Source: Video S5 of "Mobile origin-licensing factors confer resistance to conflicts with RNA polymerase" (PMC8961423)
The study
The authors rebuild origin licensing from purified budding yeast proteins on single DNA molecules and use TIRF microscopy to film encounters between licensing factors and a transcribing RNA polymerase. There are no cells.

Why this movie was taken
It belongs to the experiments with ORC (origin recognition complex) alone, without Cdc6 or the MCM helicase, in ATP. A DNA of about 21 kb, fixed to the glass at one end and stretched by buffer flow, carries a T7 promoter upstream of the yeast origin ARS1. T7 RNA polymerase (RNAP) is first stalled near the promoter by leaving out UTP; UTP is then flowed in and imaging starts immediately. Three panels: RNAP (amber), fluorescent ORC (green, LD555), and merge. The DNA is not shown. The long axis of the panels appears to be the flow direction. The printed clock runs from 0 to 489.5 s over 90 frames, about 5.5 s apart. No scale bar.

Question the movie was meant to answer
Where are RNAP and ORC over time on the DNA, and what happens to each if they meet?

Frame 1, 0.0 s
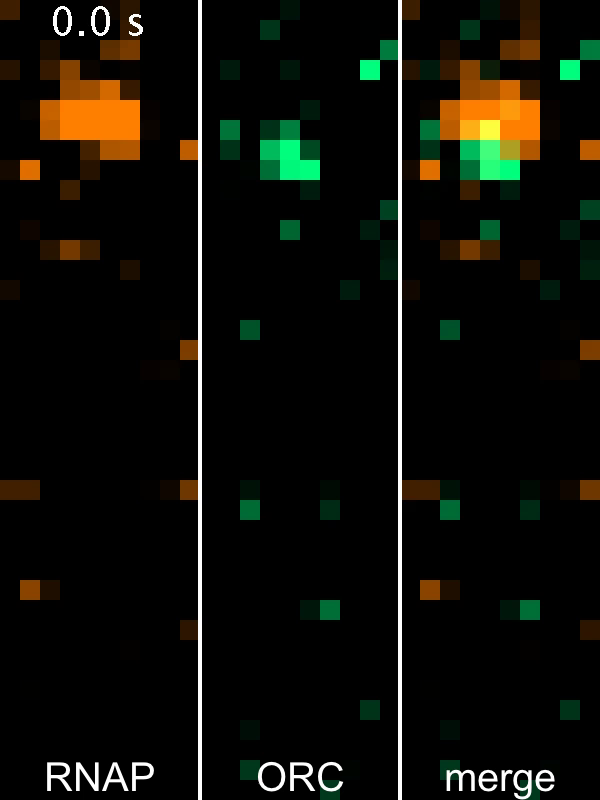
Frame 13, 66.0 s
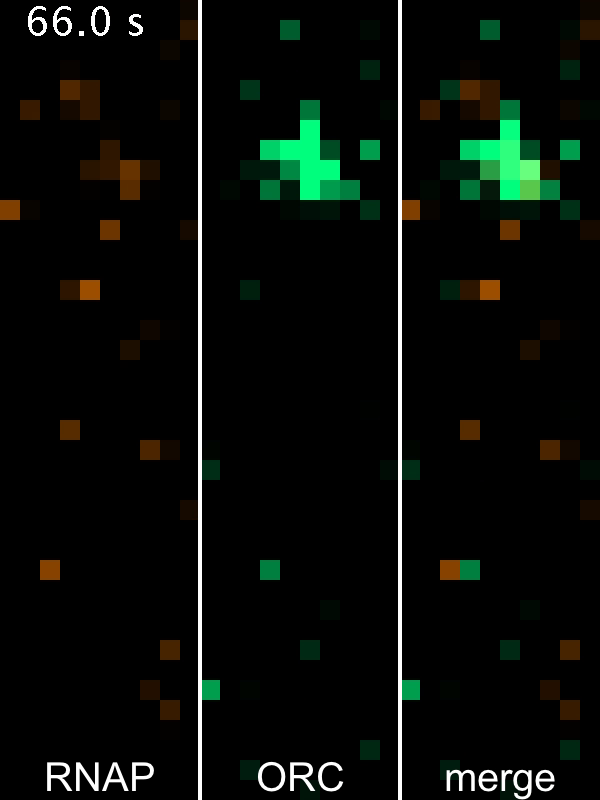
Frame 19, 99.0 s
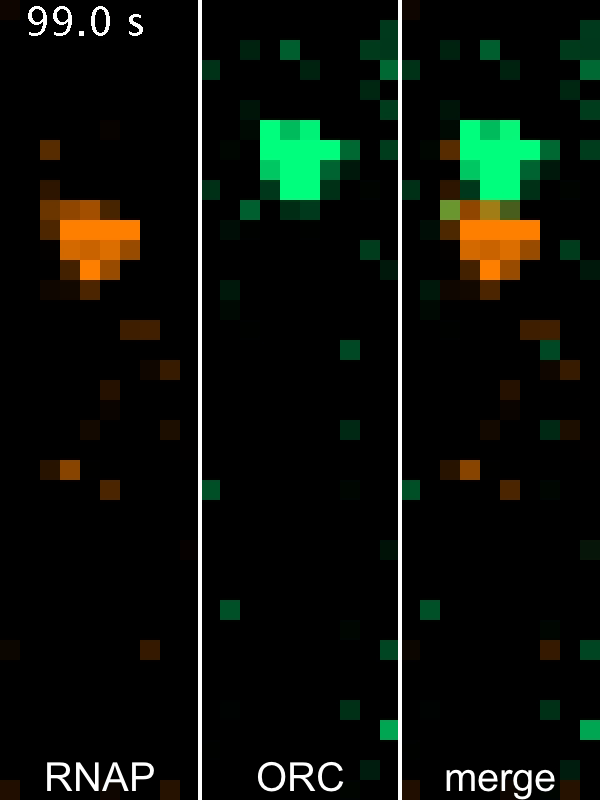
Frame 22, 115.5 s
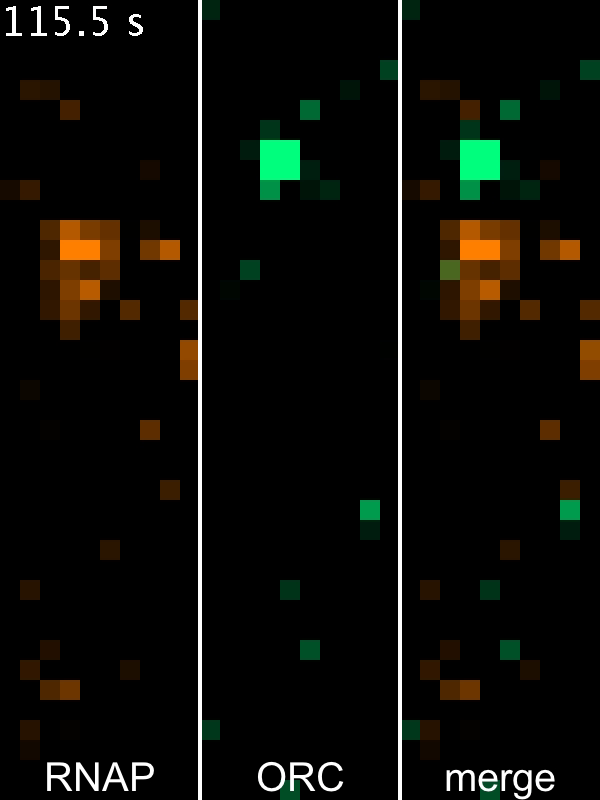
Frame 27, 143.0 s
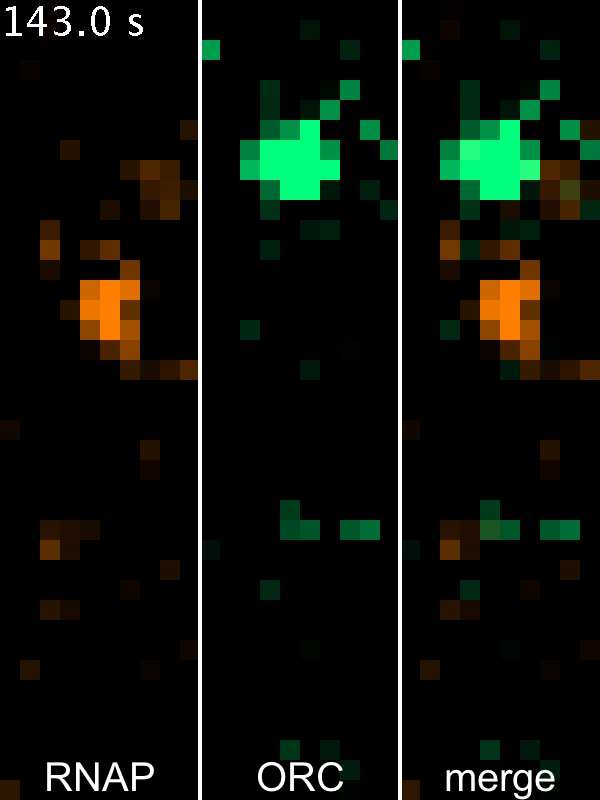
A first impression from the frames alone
RNAP apparently passes a stationary ORC with no resolved push before, during or after the crossing. Seen: one RNAP path reaches ORC, coincides with it near 49.5 s, lies beyond it by 71.5 s and is separated by 110 s. ORC's centre stays within its usual jitter of well under a pixel to about one pixel. According to the notes, a companion molecule instead shows ORC pushed to the DNA end, so the same two proteins seem to have two outcomes. Inference: bypass versus pushing may depend on ORC's state, such as ATP-bound and bent on ARS1 versus loosely held, or on a transfer step in which ORC keeps one DNA contact while RNAP goes through. If RNAP's run covers at most 21 kb in about 29 pixels, one pixel is at most about 0.7 kb, so a push of a few hundred bp followed by return or re-seating would be invisible. ORC adhering to the glass would imitate bypass.

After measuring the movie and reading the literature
Polymerase passes a DNA-bound origin protein without moving it
In this one film of one molecule, a transcribing RNA polymerase reaches the origin recognition complex, goes past it and leaves it where it was; the event is real, and the source paper already reports, counts and discusses it.

What this movie cannot show comes first: it is one event (1 of 1), it does not by itself prove that RNAP and ORC share one DNA, and it says nothing about mechanism. The sideways motions of the two spots do not correlate, but the pushed pair in Video S4 does not correlate in those frames either, so the test lacks power.

What is seen is clear. One RNAP spot leaves the promoter region, meets ORC at about 49.5 s, lies two pixels beyond it at 71.5 s and four at 110 s, and reaches the tethered end by 330 s. ORC stays put for all 490 s; its position changes by -0.01 ± 0.09 pixel across the encounter, about 0.12 kb at most on the paper's kb scale. The same fit follows a pushed ORC across Video S4. Artificial pushes show that 0.7 pixel for three frames would have been detected, while a one-frame push below about 1.5 pixels would not. So the reader's warning about a hidden small push is right, and can be narrowed.

ORC moves more across the flow than along it (ratio 3.3). None of 125 simulated fixed spots exceeded 1.84, so ORC adhering to glass is unlikely. One measurement goes against a simple picture: RNAP is about twice as bright before the encounter as just after, and is faint for several frames during it, whereas S4 starts dim and brightens. Loss of one of two polymerases or dyes is possible; the path is nevertheless near-continuous and nothing is left behind.

All this is the paper's own result. Video S5 is captioned as bypass. Figure 5K shows such a trajectory; 5I counts 21.5% bypass and 47.2% push among 265 collisions; 5L uses the same variance argument on 64 bypass molecules. Figure S5O answers the overlapping-DNA worry with an ORC pushed to ARS1 and then bypassed. Figure 6G-H shows bypass again and finds that bypassed ORC still supports MCM loading. The text states that bypass is specific to ARS-bound ORC, while ORC on random sequence is pushed: the reader's two-state idea in part. ATP state and bending were not tested as causes. The reader's transfer step resembles the Discussion's suggestion that ORC holds the displaced strand and rebinds; that remains untested. ORC release and rebinding without loss is known in helicase loading, with an MCM tether (PMC8828053).

What remains is a tighter displacement bound for one molecule: a refinement, not a finding.

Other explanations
(a) ORC stuck to glass, about 2%: against, variance ratio and Fig 5L. (b) ORC on another, overlapping DNA, about 4%: no test here decides; against at population level, Fig S5O. (c) A different polymerase seen beyond ORC from the one that arrived, about 4%: for, mean RNAP amplitude is 361 in f1-6 and 179-206 in f7-21, while S4 starts at 185-192 and rises; against, near-continuous path and nothing left behind. Loss of one of two dyes or polymerases, or free-end focus changes, would also give the dimming. (d) Full dissociation and replacement by another ORC within a frame gap, about 2%: no frame lacks a fitted ORC spot, but f15 is faint. (e) Brief push and return to ARS1, below the stated detection limits: not excluded and not separate from bypass, since the paper calls displacement under 2 kb bypass. ORC can slide back to ARS1 after a long push (Fig S6G), so this is physically plausible; no such excursion is resolved here. Probabilities are judgement.

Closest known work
Nearest, opened: PMC8961423 - the same event and the same movie. Left over as new: only a finer displacement bound on one molecule (about 0.12 kb net against the 2 kb class limit). PMC10310618, opened: review of RNAP passing protein roadblocks by their dissociation or dislodgment; the passages read do not describe ORC or a roadblock that stays. PMC8828053, opened: ORC releases its DNA site and rebinds without entering solution, tethered by Mcm2-7; similar release and rebinding, but no RNAP and a helicase tether that is absent here. PMC7998030, abstract opening only: ORC diffuses on DNA and stops at origins; no transcription.

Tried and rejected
Sideways RNAP-ORC co-movement as a same-DNA test: no correlation, but it fails on the S4 positive control in the same frames, so it counts neither way. Pause at ORC: 44 s in rows 7-10 against 38.5 s in S4, with both movies slow near the free end (rows 4-7: 49.5 and 38.5 s); not a resolved pause. RNAP dimming as quenching by ORC: not interpretable, as the display is clipped and S4 is also dim near the free end. My first, cruder static-spot simulation gave unequal x and y variances from single runs (for example 0.109 against 0.059), which went against the on-DNA test; 125 repeats with matched noise removed it (ratio at most 1.84).

